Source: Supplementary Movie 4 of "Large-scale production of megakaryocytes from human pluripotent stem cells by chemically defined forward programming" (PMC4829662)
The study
The authors switch on transcription factors in human stem cells to obtain megakaryocytes, collect the platelets these release in culture, and compare them with donor platelets in function tests.

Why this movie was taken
It belongs to a clotting test under flow. Platelets labelled with Calcein-AM (green; marks live platelets with intact membranes) are added to human blood at about 10 million per ml. The blood is perfused at an arterial shear rate (1,600 per s) through a chamber whose glass floor carries collagen spots. The caption does not say whether the labelled platelets are donor or stem-cell-derived, or whether the blood is normal or platelet-depleted. The movie is a screen recording of an EVOS microscope (display reads 60x): the highlighted tab at the top shows the channel, TRANSMITTED (grey, all cells) or GFP (Calcein-AM). Playback is at normal speed; the clock at lower right runs from 21:00:01 to 21:00:36. No scale bar is visible.

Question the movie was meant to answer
How do the added labelled platelets behave in blood flowing over collagen, relative to any thrombi there?

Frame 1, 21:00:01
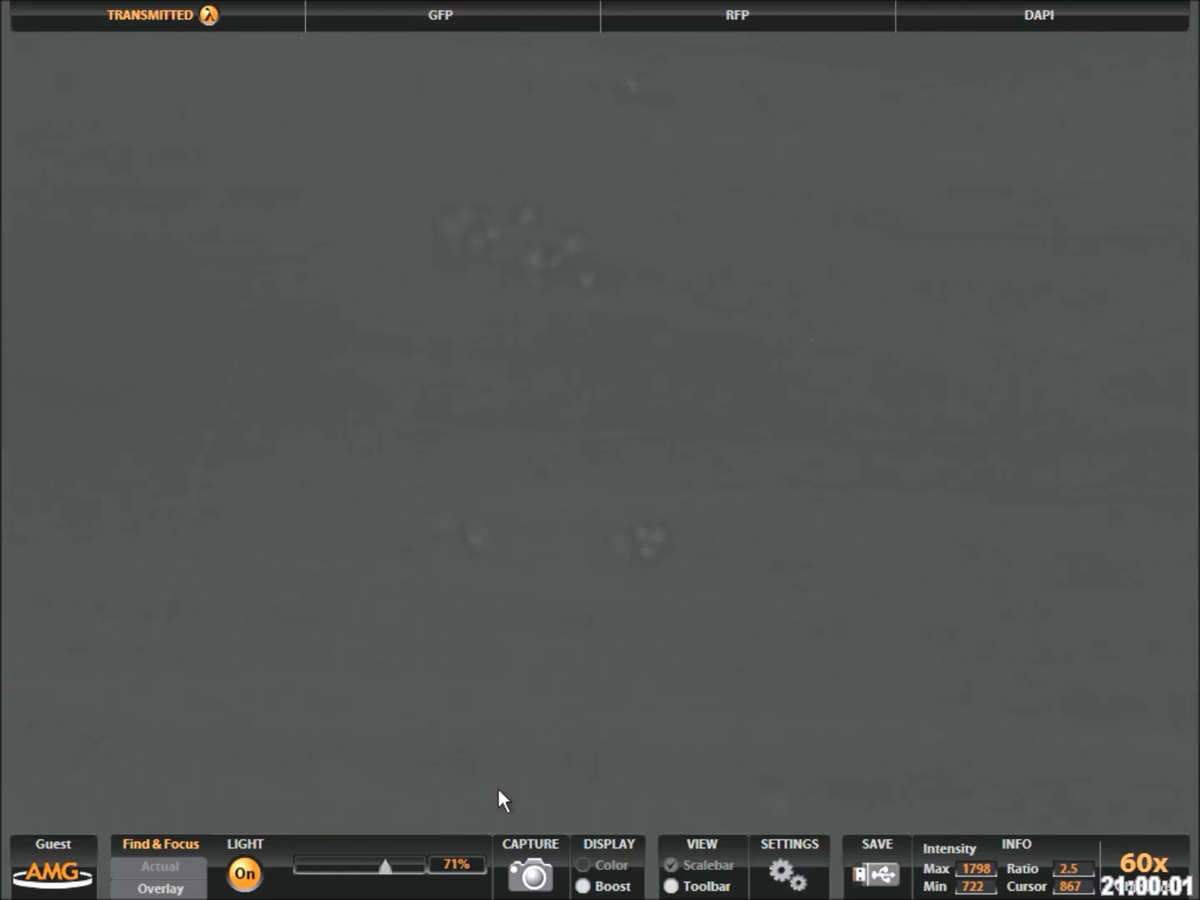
Platelets in flowing blood face a capture problem at an exposed collagen surface. From other work, at about 1,600 per s few can stop on collagen directly. Plasma von Willebrand factor binds the collagen, unfolds under shear and catches platelets through GPIb, in fast, short-lived bonds that slow them. GPVI and integrin α2β1 then engage collagen, and calcium signalling activates αIIbβ3, which holds platelets firmly and links them through fibrinogen and von Willebrand factor. Released ADP and thromboxane recruit more, while red cells crowd platelets toward the wall. The experiment asks whether the added Calcein-loaded platelets, a minority among the blood's cells, can complete this sequence and join thrombi.

At this moment adhesion is sparse. In transmitted light, one loose group of roughly ten small, rounded bodies, a tight cluster of about three and one or two fainter bodies stand out on an otherwise mostly bare floor. They are probably adherent platelets in small early aggregates, since cells in the stream should pass too fast to resolve; the faint lengthwise streaks are probably that moving blood. A single frame cannot prove they are attached, and without the GFP channel none can be assigned to the labelled or the blood's own platelets.

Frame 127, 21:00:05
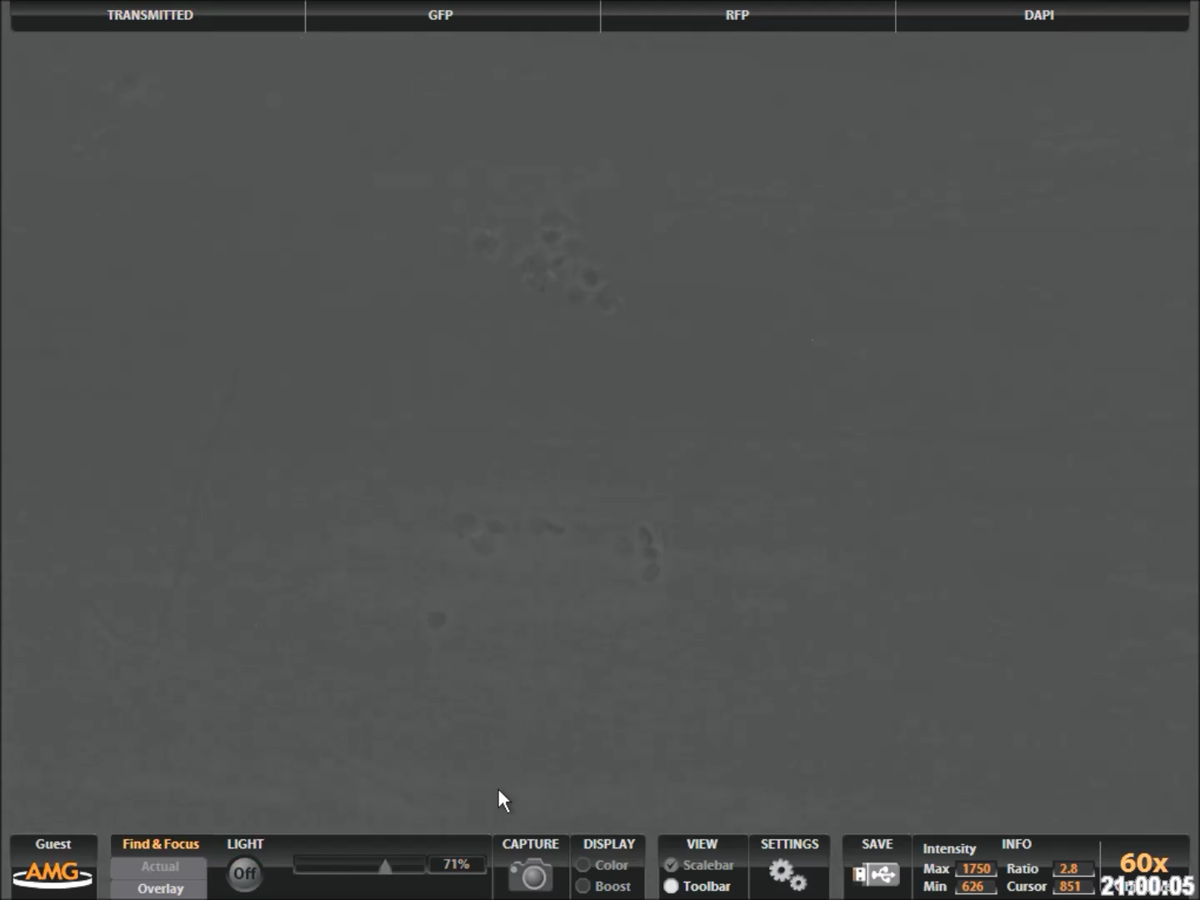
The small aggregates are held to the floor and are still being remodelled, gaining as well as losing platelets. Both main groups keep their places for about four seconds in blood that would sweep free cells away at once, which supports the earlier reading of adherent platelets. Within the first second the lone body at one end of the upper group becomes two and the tight trio gains a fourth member. The upper group then adds another body at that same end, while an outlying body at its other end slides away along the flow axis and is lost. The trio's new member swings round until a short chain lies across the flow. Slender bodies appear between the two lower groups, and an isolated one shows below them only at the end.

This fits platelets being caught by short-lived GPIb–von Willebrand factor bonds, with some sliding or letting go before integrins lock them down, though the movie does not show which receptors act. The lone body may be newly landed or only passing. The switch from bright to dark bodies is probably refocusing and comes after the first arrivals, so those gains look real, but net growth over the whole interval cannot be counted. The labelled platelets remain unidentified: the transmitted light has just been switched off, but no Calcein signal is visible yet.

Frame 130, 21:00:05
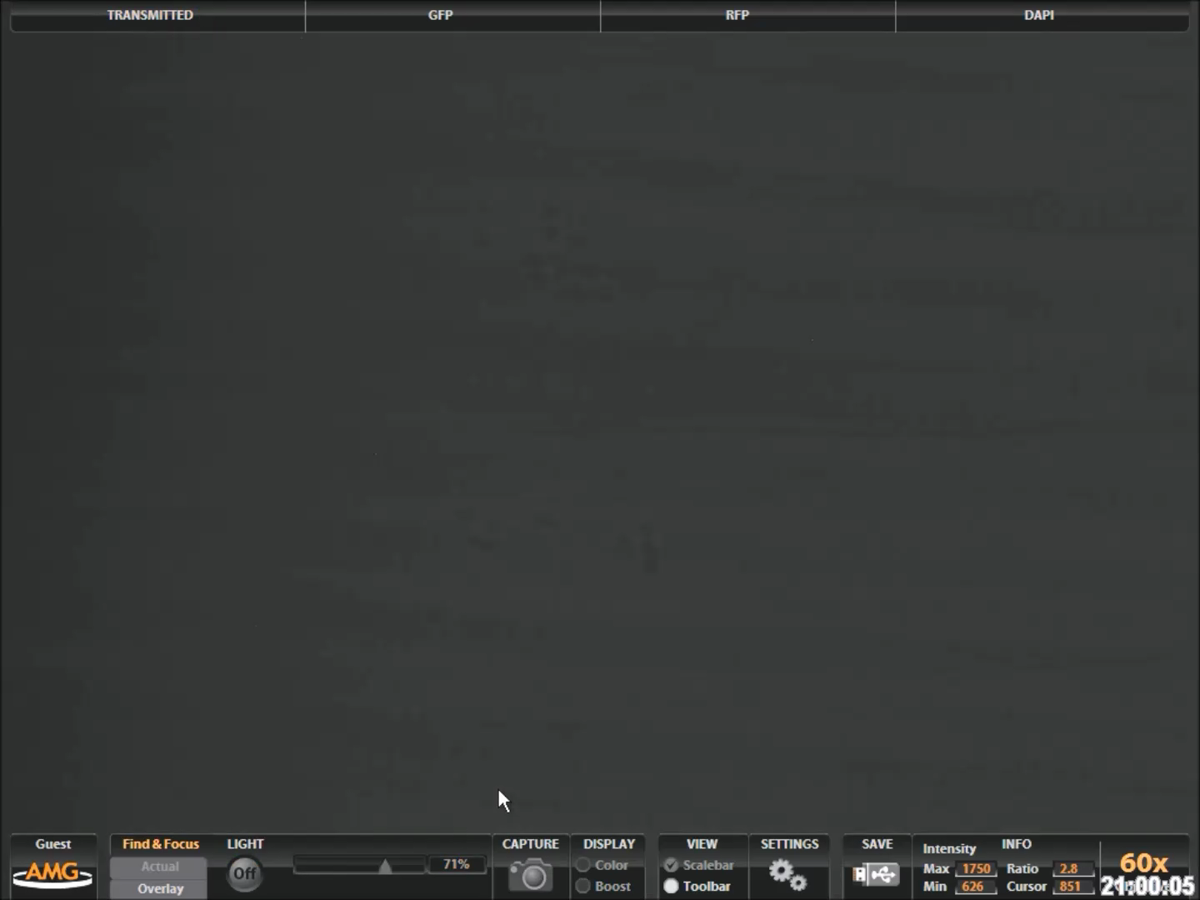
The platelets show no change that can be called biological over this fraction of a second. The field darkens because the transmitted lamp is fading out, so the aggregates' loss of contrast does not mean they have detached. Faint traces of the upper group and of the short chain across the flow persist in the same places, consistent with platelets still held to the floor. The lone body can no longer be made out, but in this light that cannot separate a platelet that let go from one that is simply too faint to see. Lengthwise streaks, probably blood still moving past, remain across the field.

No Calcein signal has appeared, and because the GFP channel is not yet marked as active, its absence says nothing about whether labelled platelets have joined these aggregates.

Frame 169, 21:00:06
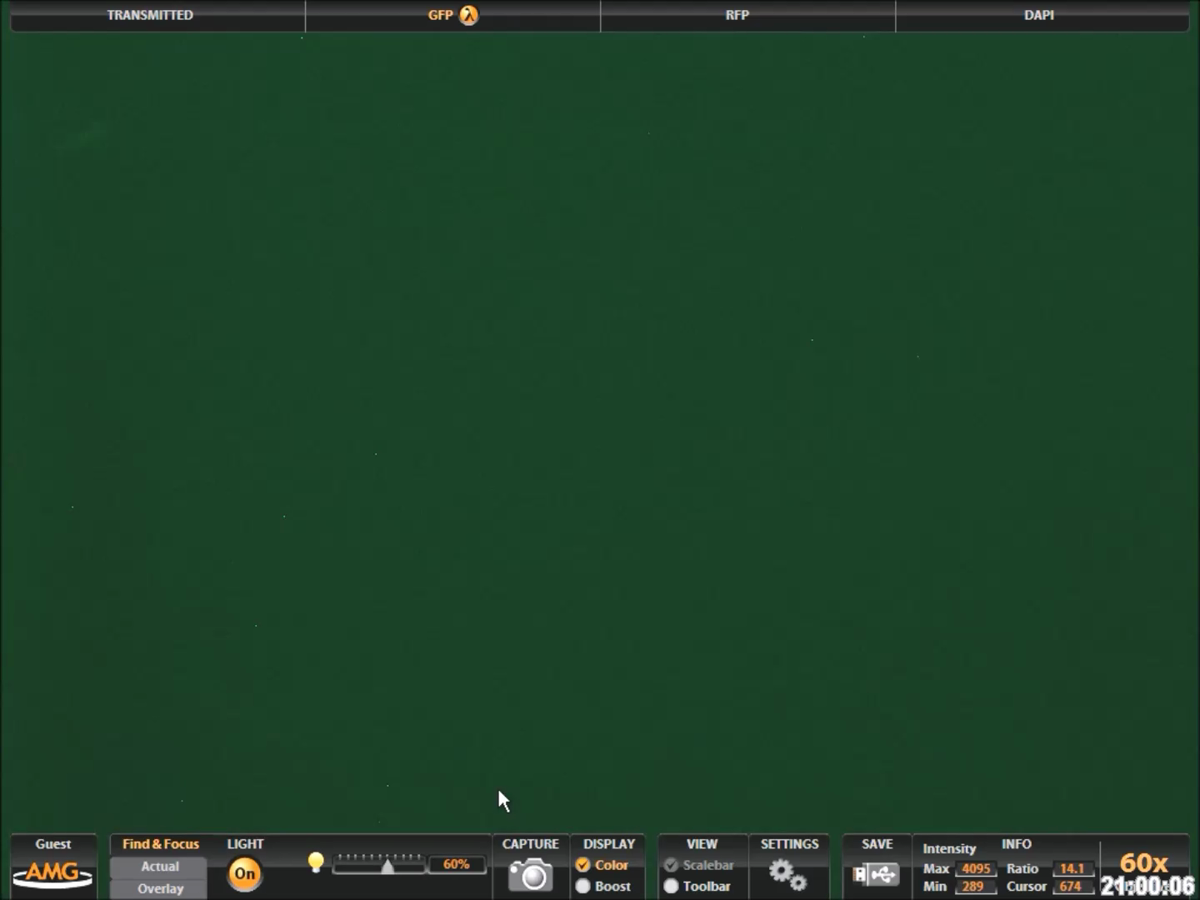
The small aggregates now appear to be built mainly, perhaps entirely, from the blood's own unlabelled platelets. With the GFP channel on for the first time, no Calcein-bright body shows where the upper group and the chain lay a second ago. They have probably not detached, since unlabelled platelets are simply invisible in this channel.

Chance alone could explain this. Donor blood typically holds 150–400 million platelets per ml, so at 10 million per ml, ten adherent platelets might include fewer than one labelled cell; in platelet-depleted blood the odds would be higher. Labelled platelets whose membranes had become leaky would also lose Calcein, and the signal may not have settled after the switch.

The even glow is probably background from plasma, free dye or out-of-focus cells. A faint smear far to one side of the aggregates is too weak to call a labelled platelet. The pinpoints are probably camera noise, as one was already present before GFP came on.

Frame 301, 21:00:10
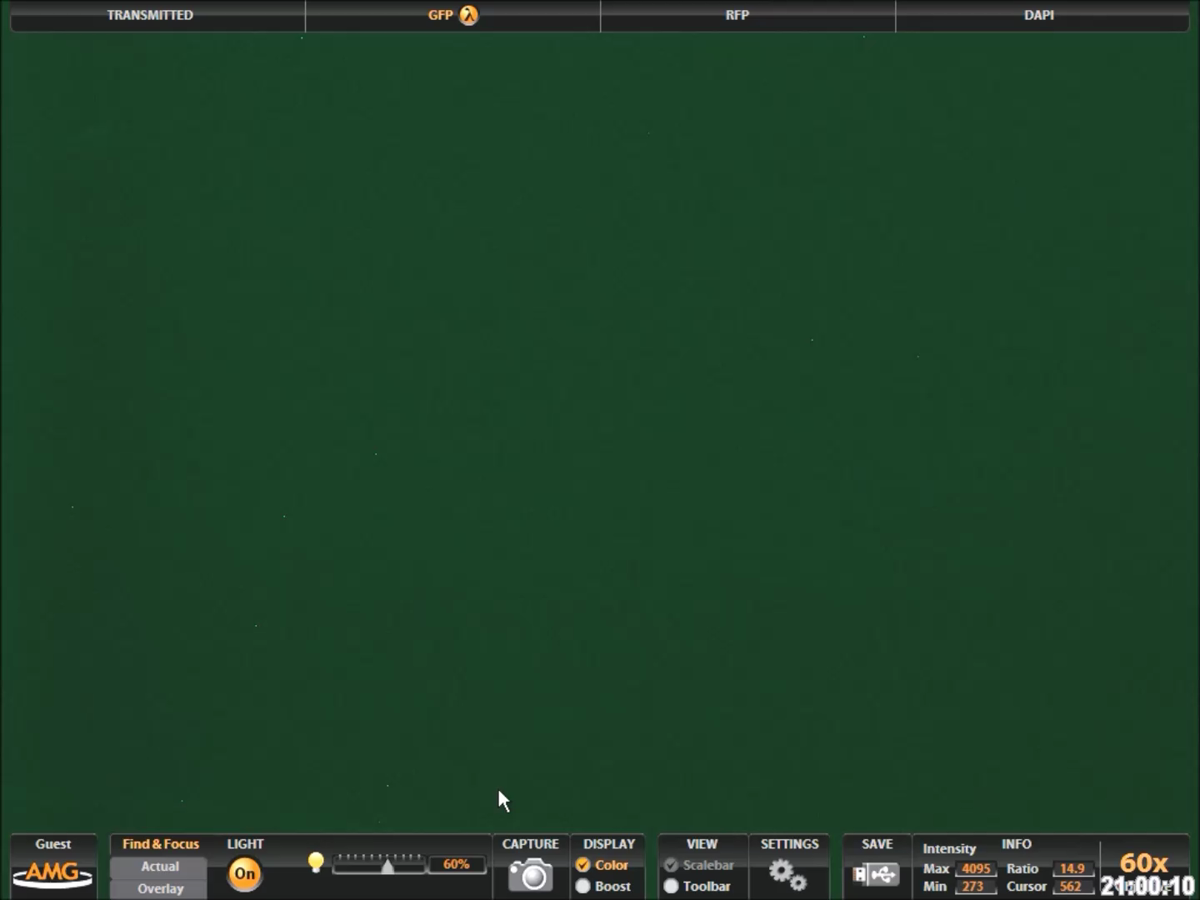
Live labelled platelets are reaching this part of the chamber, but none stays. At about 21:00:08 one Calcein-bright platelet appears as a compact body while another cell passes as a long, faint streak, probably carried freely above the focal plane. Since the compact platelet barely smears in the same exposure, it was moving far more slowly, probably braked at the floor. It is gone within about a second, and no labelled cell remains at 21:00:10.

Such a brief stop fits a GPIb–von Willebrand factor tether that broke before integrins could secure the platelet, though the receptors are not visible. It may have slid on or released, and whether it touched collagen or an unlabelled aggregate cannot be told in this channel.

These sightings show that Calcein is retained and detectable in at least some cells, weakening the earlier dye-loss and channel-settling explanations for the dark aggregates. Rarity remains sufficient: one lost platelet does not demonstrate poor adhesion.

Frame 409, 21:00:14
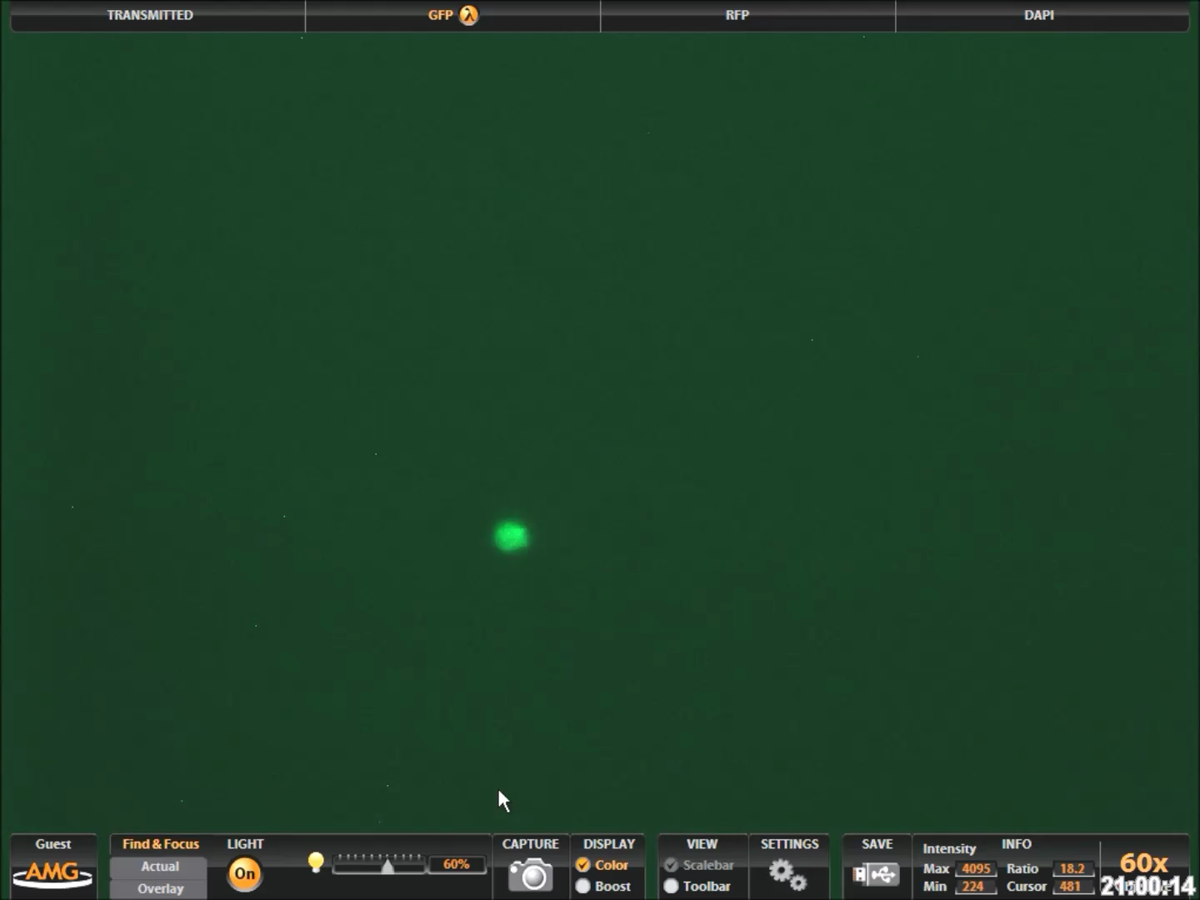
A live labelled platelet has now braked from a slide to near rest, while an earlier arrival failed to hold. After more than two seconds with nothing but a faint streak or two, a compact, tapered Calcein-bright body appears at 21:00:13 far across the flow. It stays almost still for about half a second, then slides lengthwise and is gone, as expected when short-lived tethers fail. Just before it vanishes, a second platelet comes in elsewhere, smeared over about two body widths. It then rounds up about one body width farther along and creeps only about a third of its width in the next half second. Both slide the same way, which gives the downstream direction.

At this shear rate, a free cell 1 µm above the floor would travel about 1.6 mm per second, so both were strongly slowed at the surface. In other work, GPIb–von Willebrand factor bonds form fast and break soon, giving just this stop-and-go motion (PMC6763557). Another cell leaves a faint, bent streak, brighter near one end, so it may have slowed on its way past or changed height.

The round platelet has been held for only about half a second, so firm adhesion is unproven. Whether it met collagen or an unlabelled aggregate remains hidden in this channel.

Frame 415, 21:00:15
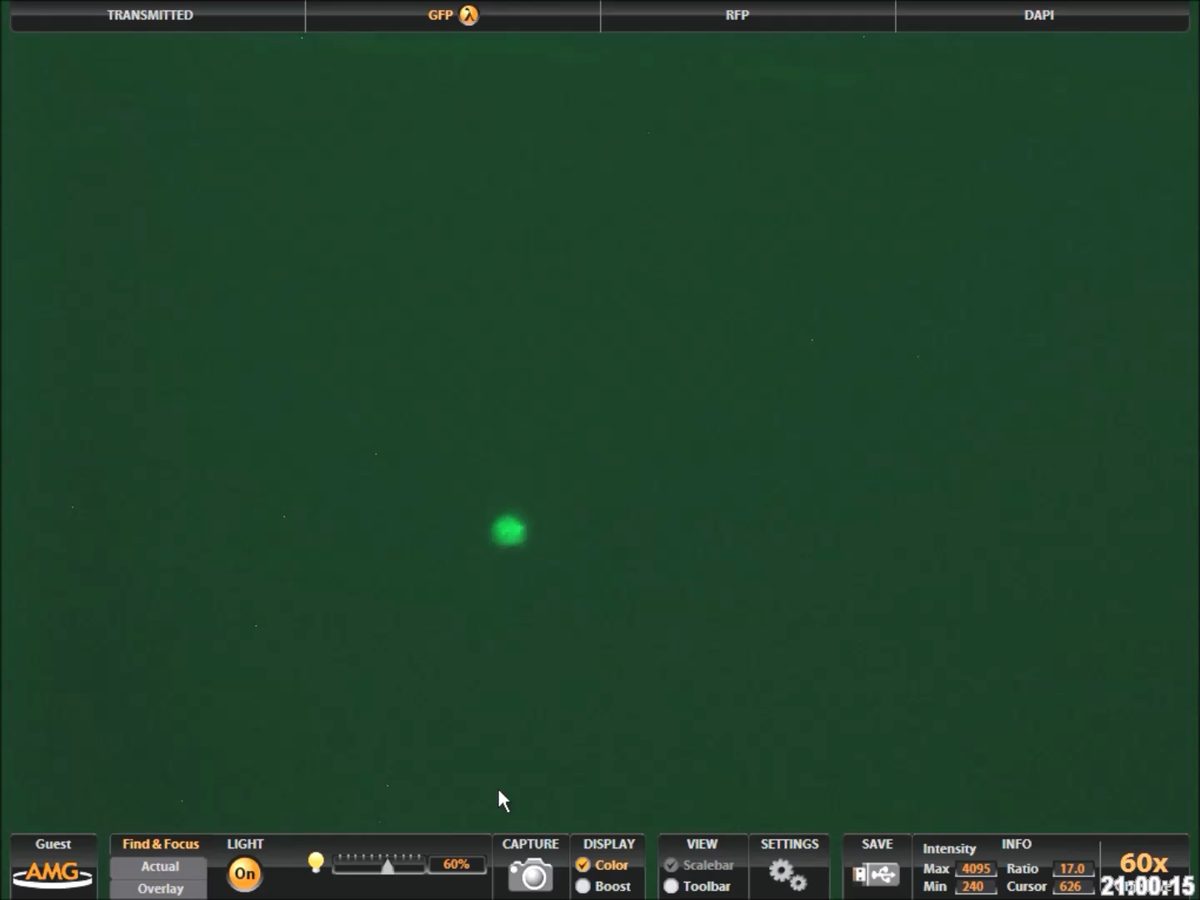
One labelled platelet remains held against the flow after braking from its slide. The rounded Calcein-bright body stays compact and shifts by only about a tenth of its own width. The clock ticks over once across a break in the recording, so the wait may be well under a second, but a free cell near the floor would cover about 100 µm in even a fifteenth of that. This strengthens the reading that it has tethered. Its retained Calcein shows an intact membrane.

The shift runs mainly across the flow, so it does not look like downstream rolling. It could be a platelet wobbling on its bonds or slight stage drift. A faint lengthwise streak is probably another labelled cell passing above the focal plane.

Integrins may be securing the platelet, but longer residence would be needed to distinguish that from repeated GPIb bonds. Whether it sits on collagen or an unlabelled aggregate remains hidden.

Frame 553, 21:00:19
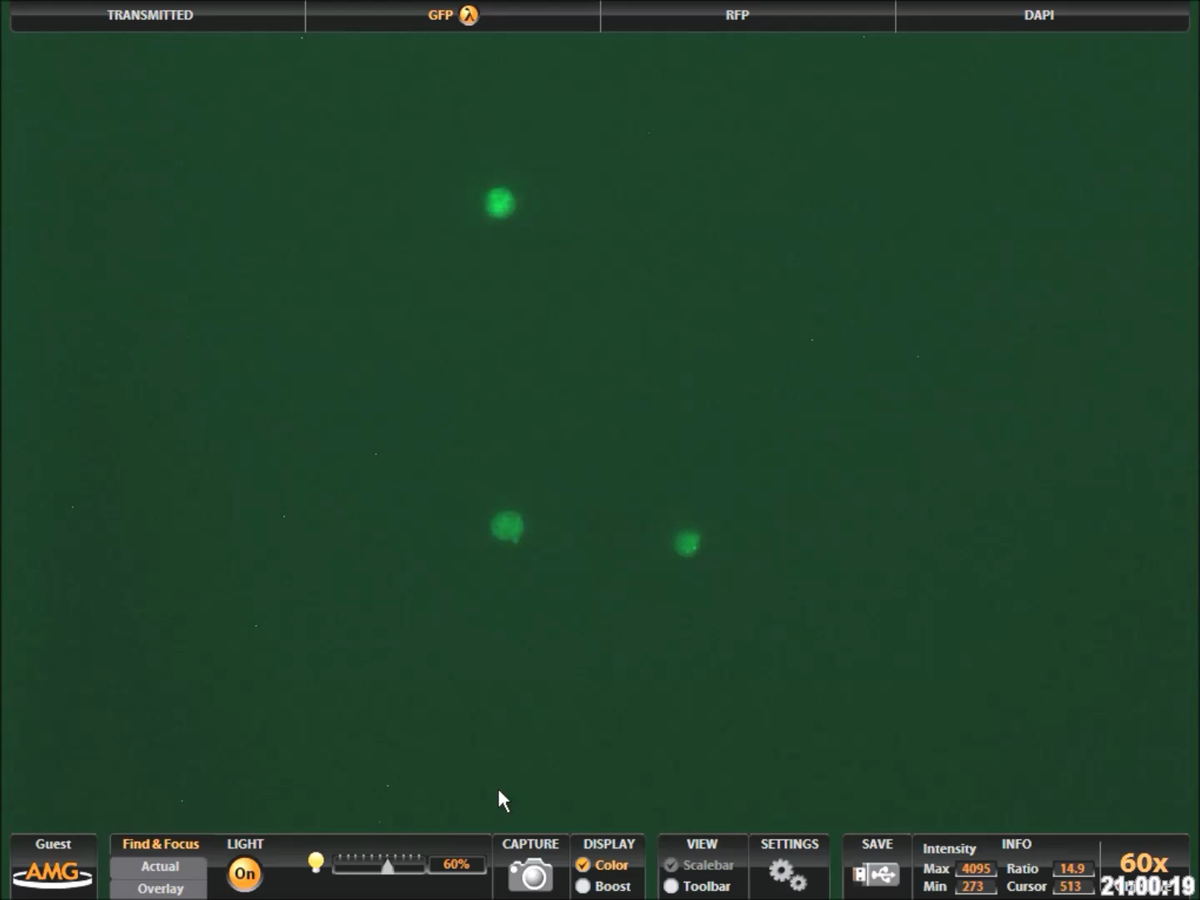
More labelled platelets are now being slowed at this surface: the first has held for about five seconds, two others have braked, and two more touch only briefly. The first platelet's residence strengthens the case for firm adhesion, probably through integrins. It blurs and sharpens again because focus was changing, and ends dimmer with a small point at its margin, possibly an early pseudopod. Its steady fading could be bleaching, flattening or some Calcein leakage.

Both newcomers move by stick-slip. One, on the far side, creeps about a quarter of its width in over a second, then slips more than half a body width, tapered behind, and rounds up. The other creeps, then slips about one and a half body widths in roughly a quarter of a second and nearly halts. Both move downstream, the way the first slid in. The two slips fall within about half a second of each other although the platelets are some nine body widths apart, so a shared flow disturbance is possible, but chance could also explain it. The first platelet does not move, which argues against stage shift. A defocused labelled body at about 21:00:16 and a bright, tapered one at about 21:00:19 linger at nearly the same place between the newcomers' paths and are then gone within a fraction of a second.

This fits GPIb–von Willebrand factor bonds breaking and re-forming. The three held platelets sit apart, so no labelled aggregate has formed; unlabelled partners remain hidden.

